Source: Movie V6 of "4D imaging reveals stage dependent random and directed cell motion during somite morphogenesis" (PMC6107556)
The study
The authors use two-photon time-lapse microscopy on tissue explants from transgenic chick embryos (HH stage 14/15), in which all cells carry membrane-bound GFP. They measure cell number, size, division and movement in somites of different developmental stages.

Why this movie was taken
It is the early-stage member of a set of three tracked movies (early, mid, late). Early somites (SI–SIII) are still epithelial. The tracked region is the dorsal part, above the central cavity (somitocoel). The explant keeps its neighbouring tissues and is untreated. Images were denoised, inverted, bandpass filtered and background subtracted, so GFP-labelled membranes look dark and cell interiors lighter. Coloured lines are computer-generated cell tracks; colour is time, blue early to red late (bar at right). Single panel, 11 frames. Stacks were taken every 20 min; no clock is printed. The scale bar is unlabelled (20 µm in the matching figure). Rostral and medial directions are not marked.

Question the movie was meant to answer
How do individual cells in this region move over time, how far, and in which directions?

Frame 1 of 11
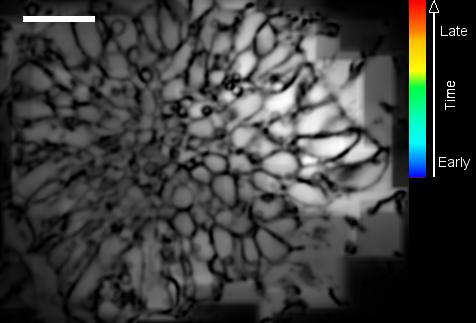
This is a young epithelial somite, a block of paraxial mesoderm just segmented from the presomitic mesoderm. In chick somites of this stage, known from other work, spindle-shaped cells form a pseudostratified wall around a somitocoel holding mesenchymal core cells, with N-cadherin restricted to the inward apical ends. The outward basal ends meet a dense fibronectin matrix, while laminin is still patchy (PMC2759537). Nuclei shuttle along this axis (PMC4730126). Later, the ventral part loosens into sclerotome while the dorsal part stays epithelial as dermomyotome.

The tissue is still in that epithelial state. Membrane GFP outlines closely packed cells, and around much of the periphery their long axes radiate from a centre crowded with small profiles. That fits a section through the dorsal wall just above the cavity, where narrow apical ends converge and wider cell bodies lie outside. Rounder outlines beside the centre are probably cells cut across their long axis, though some could be rounding for mitosis. The small, heavily outlined rings may be membrane blebs or cell fragments.

No tracks exist yet, so this frame shows architecture only. Tracking will test whether cells hold their places, shuttle along the radial axis, exchange neighbours or drift together with the whole explant.

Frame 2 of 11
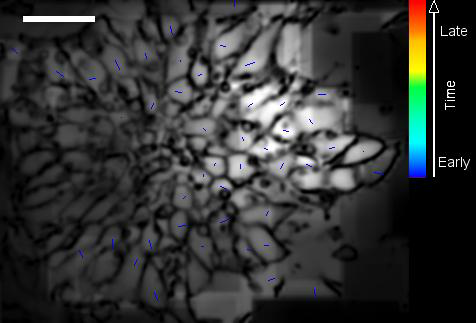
The somite cells are moving within a tissue that keeps its epithelial order. Over the first interval, nominally 20 minutes, the tracked cells shift by only about 1–3 µm (taking the bar as 20 µm), well under a cell width, and the radial rosette around the crowded centre persists. The short tracks point in many orientations, even between neighbours, so drift of the whole explant cannot account for all the motion. More than half of the peripheral steps lie near the radial axis, as expected if cell bodies shift between apical and basal ends, but others cut across it. One step cannot show whether a cell will continue or return.

Outlines change throughout the tissue, not only at the outer margin, so few profiles can be matched with confidence to the previous frame. At the margin two rounded profiles now lie side by side. Actomyosin-driven shape change or a recent division could produce this, but a section that has slid through elongated cells explains a tissue-wide change more simply. The dimmer half holds fewer tracks, and none in its middle, so those untracked cells cannot be counted as stationary.

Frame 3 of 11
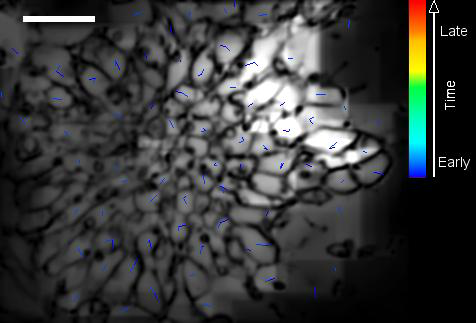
The somite cells are jostling in place rather than travelling. With a second step added, many tracks bend sharply or fold into hooks and Vs, and neighbours turn different ways, so most followed cells stay within a few µm of where they began, less than a cell width. Such low persistence is what I would expect where adhesion to neighbours, and to matrix at the basal ends, restrains each cell while actomyosin contraction, nuclear shuttling and pushing neighbours displace its body; reshaping alone would also shift a tracked centre.

More short tracks appear in the dimmer half, including its middle, where no cell was followed before, so motion is not confined to the better-resolved side. Several older tracks gained no step, which more likely means lost tracking than cells at rest.

The radial rosette persists although many outlines differ, most clearly among the outer-margin cells. Neighbour exchange, division or movement through the optical plane could each explain that; no division can be followed here.

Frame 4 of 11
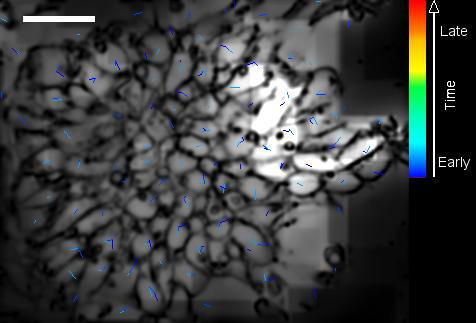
The somite cells keep reshaping and shifting locally without leaving their neighbourhood. With a third step added, some tracks run on in the same direction while others kink or double back, and nearly all still span less than a cell width. Each cell's path therefore remains weakly persistent, and no shared direction has emerged.

Cell outlines change far more than the tracks do. At the outer margin, broad polygonal profiles give way to slender ones lying side by side along the outward axis, while a neighbouring edge now bulges as a rounded dome. Cortical actomyosin and shifting nuclei could reshape cells this way within 20 minutes, but a small change in the optical plane would also swap profiles, so I would not count these as neighbour exchanges.

The rosette is less sharply radial than before: rounder profiles now sit in and around the crowded centre, and alignment of cell borders with the radial direction has slipped to about 0.60 from 0.73 two intervals ago (1 is fully radial, 0 no preference). The section may be crossing the wall at another level, or cell bodies may have shortened. The two rounded margin cells remain adjacent, which neither proves nor excludes an earlier division.

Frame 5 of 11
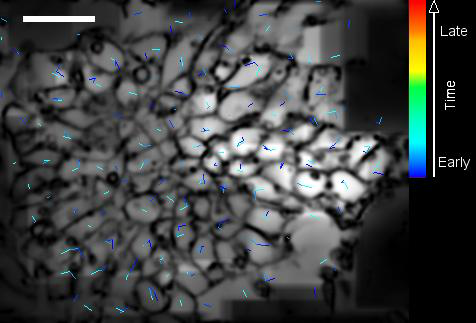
The somite cells keep their neighbourhoods while their cross-sections change shape. The newest steps are again only a few µm or less, many turning away from the previous one, so after four intervals the followed cells still show little net travel and no clear common heading.

At the outer margin, the pair of rounded cells stays side by side and becomes plumper, while the slender profiles next to them give way to shorter, rounder or irregular ones. Cells could be shortening through cortical contraction, or their wide, nucleus-containing parts could be moving into this section. Because outlines change across the whole tissue at once while tracks stay short, a shift in the section through tilted, elongated cells probably explains much of it. The pair's persistence shows stable contact, but no cleavage is visible.

The rosette has lost radial order again. Border alignment with the radial direction is now about 0.5, against 0.7 at the start, as plumper and rounder profiles replace many narrow converging ones. Cells still abut without visible gaps, so this is not dissociation into mesenchyme; a new section level, or real shortening and rounding within an attached epithelium, remain possible.

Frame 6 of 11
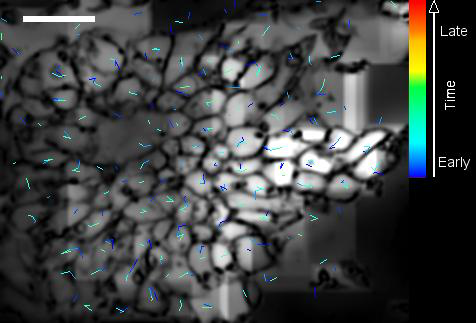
The tracked cells still hold their neighbourhoods. With five steps recorded, most paths remain folded and shorter than a cell width, with no clear shared heading and only a few running straighter for about 4 µm.

What changes most is the section. On the dimmer side of the rosette's centre, a smooth patch about 17 by 12 µm, almost free of membrane outlines, replaces the small profiles that had crowded there, and surrounding cells border it. Its place, about 10 µm from where cell axes converge, fits the somitocoel or its densely packed roof entering the plane, but poorly resolved membrane could look the same. A cavity newly forming is less likely, because outlines have changed tissue-wide while tracks barely lengthen, suggesting that the tissue has tilted or shifted in depth relative to the plane.

At the outer margin, the paired cells flatten but stay in contact, and two neighbours beyond them lengthen along a straight shared border. Below, the broad dome is gone, with slender profiles and plump, rounded ones nearby. Contraction or rounding before mitosis could contribute, but no cleavage is visible.

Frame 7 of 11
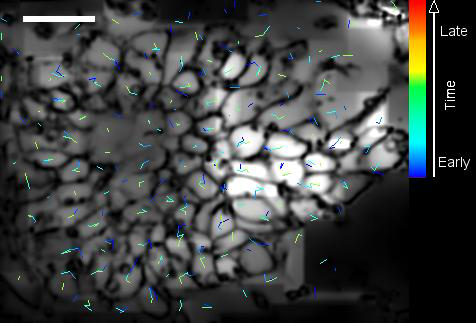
The somite cells keep their neighbours through another interval, best seen in the bright group between the centre and the outer margin. Several of these cells can be matched to the previous frame, including a round one, the oval one outward of it and two below, and they hold the same order while their outlines round up or lengthen. Smaller cells nearer the centre also keep their order. Cortical tension and shifting cell contents, or a small tilt of the section, could reshape them without breaking adhesion. The newest steps are again about 1–3 µm, some continuing and others turning, with no common heading.

At the outermost tip, the two lengthened cells become shorter and more irregular, and slender profiles lower on the margin give way to broader ovals, probably different levels of the same elongated cells.

The smooth patch persists, and borders are fading in a second area beside it, which favours a real feature such as the somitocoel or its roof over a brief loss of resolution. Track segments lie over it, however, perhaps from cells at other depths, so its identity stays open.

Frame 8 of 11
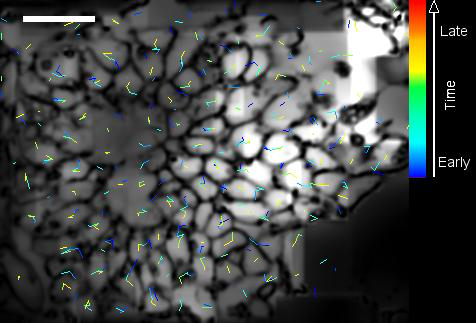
The somite cells still hold their neighbourhoods, but a few are moving outward with some persistence. One near the outer margin adds another outward step of about 3 µm; its path, mostly straight with one brief hesitation, now spans roughly 9 µm, and the cell's outline shifts with it. A second cell, on another side of the rosette about halfway out, has crept outward by about 6 µm since the first tracked step. Both run close to the radial axis, so the cell bodies may be moving basally, though pushing by neighbours or a tilting section could contribute. Elsewhere the new steps are short and often turn.

The round cell, the oval one outward of it and the cells below keep their order while becoming more angular, and the paired cells remain in contact. No cleavage is visible.

The smooth patch persists and joins a second area almost free of outlines, while profiles bordering it sharpen. That modestly favours the somitocoel or its roof over tissue loosening.

At the outer margin, a slender, membrane-rich body with small vesicle-like spaces replaces a long oblique border. It is possibly a blebbing or dying cell, or one newly in the plane.

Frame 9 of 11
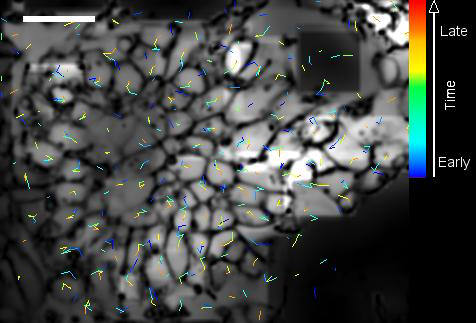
The somite cells are still not travelling far, but the outer margin is reshaped more abruptly than their tracks move. The new steps remain short and differently oriented. The outward-moving marginal cell gains no visible step, so its persistence has either paused or its tracking was lost. The second outward mover, halfway out, now looks drawn out along the radial axis beside its neighbours.

Nearer the centre, two neighbouring cells stay side by side with similar outlines, evidence of stable contacts there. Outward, the round cell broadens and the oval one is hard to match, with irregular profiles and a long oblique border in their place. Because this is strongest at the margin, tissue tilt or bending there is more likely than many neighbour exchanges, though contraction could add to it.

A heavily outlined, mottled round profile about 9–10 µm across appears there. It could be a blebbing or rounded cell; mitosis is less likely, since cells of pseudostratified epithelia usually divide apically, and no cleavage shows. The vesicle-laden body nearby persists, more compact.

The smooth patch persists, now separated by a border from its equally smooth extension. Two bordered areas could be parts of the somitocoel roof or large, weakly outlined cell bodies, so its identity is no clearer.

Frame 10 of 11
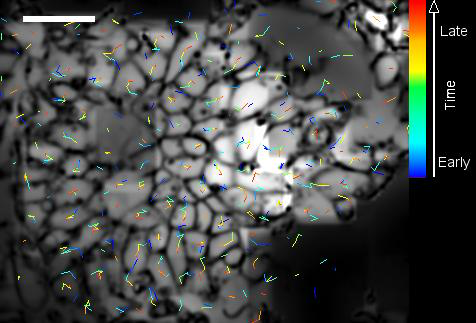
The somite cells still jostle within their neighbourhoods. New steps remain about 1–3 µm and variously oriented, and the marginal cell that had moved outward gains no visible step again, so its run lasted only part of the record, or its tracking was lost. The second outward mover does continue, adding a short outward step as a slender radial profile.

The outer margin changes most. The long oblique border is gone, and plump oval and smaller polygonal profiles fill its place, while a broad cell spreads along the outer edge. Without matching long displacements, tilt or bending through tall cells explains this better than wholesale neighbour exchange.

The mottled round profile stays in place but narrows from roughly 9 to 7 µm between its membrane midlines, inside a thick rim. It is probably a rounded, possibly dying cell, or a sphere now cut off-centre; no cleavage is visible.

Tightly apposed polygonal profiles lie beside the centre, with radial ones outside, but alignment with the radial axis stays near 0.5, well below its starting value of about 0.7. Continuous contacts argue against dissociation, not against partial rounding. The smooth patch remains; one straight edge comes from block-wise processing, yet its persistence over several intervals suggests a real region of weak or unresolved membrane signal.

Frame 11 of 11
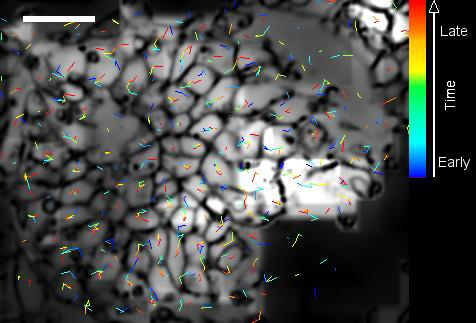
The somite cells finish the record, nominally 200 minutes, still jostling within a continuous epithelium. New steps of about 1–4 µm point in different directions, even between neighbours. Near the centre, several cells keep the same order and contacts and have shifted by only about 1 µm since 80 min. Slender cells further out stand side by side along the radial axis; one of them, the second outward mover, has travelled about 9 µm outward since tracking began while its profile lengthened from roughly 8 to 14 µm. Stable adhesion with local pushing, nuclear shifts and cortical contraction would explain this, though none of these is measured here.

The accumulated paths show a weak outward tendency: among those that can be read over several intervals, about six in ten end farther from the centre than they began, by well under 1 µm on average. Spreading of the tissue, basal shifts or a changing section could produce it. Most paths cover only part of the time scale, so longer journeys could have been missed.

The mottled round profile remains in place at about 7 µm, its rim fainter, without cleavage or further shrinkage, so death remains unproven. Toward the outer margin, saturated contrast hides most borders, so the apparent loss of cells there is not biological evidence.

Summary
An early somite is an epithelial ball. In other work, its tall cells carry N-cadherin apically around the somitocoel and meet fibronectin matrix basally (PMC2759537), while nuclei shuttle between the two ends (PMC4730126). Here, membrane GFP shows cells radiating from a crowded centre (0 min). Cells stay closely apposed for nominally 200 min, so no dissociation is seen. Radial order weakens, however: border alignment with the radial axis falls from about 0.7 (0–20 min) to about 0.5 by 80 min and stays at or below that. A change in section level could do this, as could real rounding of cells. From 100 min a smooth, outline-poor patch about 17 µm long persists beside the centre, perhaps the somitocoel or its roof.

Within the tissue, cells jostle. From 20 min, tracked cells move about 1–4 µm per 20 min interval, often turning. Matched cells near the centre keep their order from about 80 to 200 min, shifting by about 1 µm. Two cells ran outward about 9 µm: one near the margin by 140 min, with no visible step afterwards, and one halfway out over the whole record. Adhesion, contractility and nuclear shifts probably produce this pattern, but none was measured. Outlines changed more than the tracks did, from about 80 min most strongly at the margin, probably partly through tilt of the section. No division was seen.

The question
The movie answers it partly. Followed cells mostly make small steps and fold back on themselves; paths readable over several intervals have a median net shift of about 2 µm, and about 85% span 5 µm or less. Headings vary even between neighbours, with a weak outward bias (about six in ten, by about 0.7 µm on average). In forming chick somites tracked in 3D every 10 min, cell bodies moved about 40 µm in 90 min for a net 5 µm (PMC2759537), so sampling every 20 min probably hides much of the path. Frames 2–4 show the turning begin, frame 8 the marginal run, and frame 11 the accumulated paths. Matched neighbours in frames 5–11 independently support cells near the centre staying put. The limits are real: most tracks cover only part of the time scale, so longer journeys could be missed. Depth movement is not readable, local drift cannot be fully separated, and unmarked rostral and medial directions prevent anatomical headings. In the mid-stage movie, paths read the same way lean inward instead, so the outward bias needs testing in more somites.

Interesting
First, two cells moved roughly radially outward (frames 4–8 near the margin; frames 2–11 halfway out, lengthening as it went). This could be a basal shift of the cell body during nuclear movement, pushing by neighbours, or a slowly spreading or tilting tissue. My confidence in the movement is fair, in its cause low. A nuclear label with membrane GFP in 3D, faster imaging and inhibition of myosin or microtubules would test it.

Second, a mottled, thick-rimmed round profile narrowed from about 9 to 7 µm while staying in place (frames 9–11). It may be a dying or rounded cell, or a sphere cut off-centre. My confidence in death is low. Annexin V or a caspase reporter, with full stacks, would distinguish these; phospho-histone H3 would test for mitosis.

Third, the rosette lost radial order as the smooth patch appeared (frames 3–7), and later the outer margin changed more than the centre. The section may have moved through the dorsal wall, or cells may have shortened while staying attached. I am moderately sure of the change but not its cause, given processing and tilt. Unprocessed 3D segmentation, N-cadherin and fibronectin staining, and blebbistatin would help.

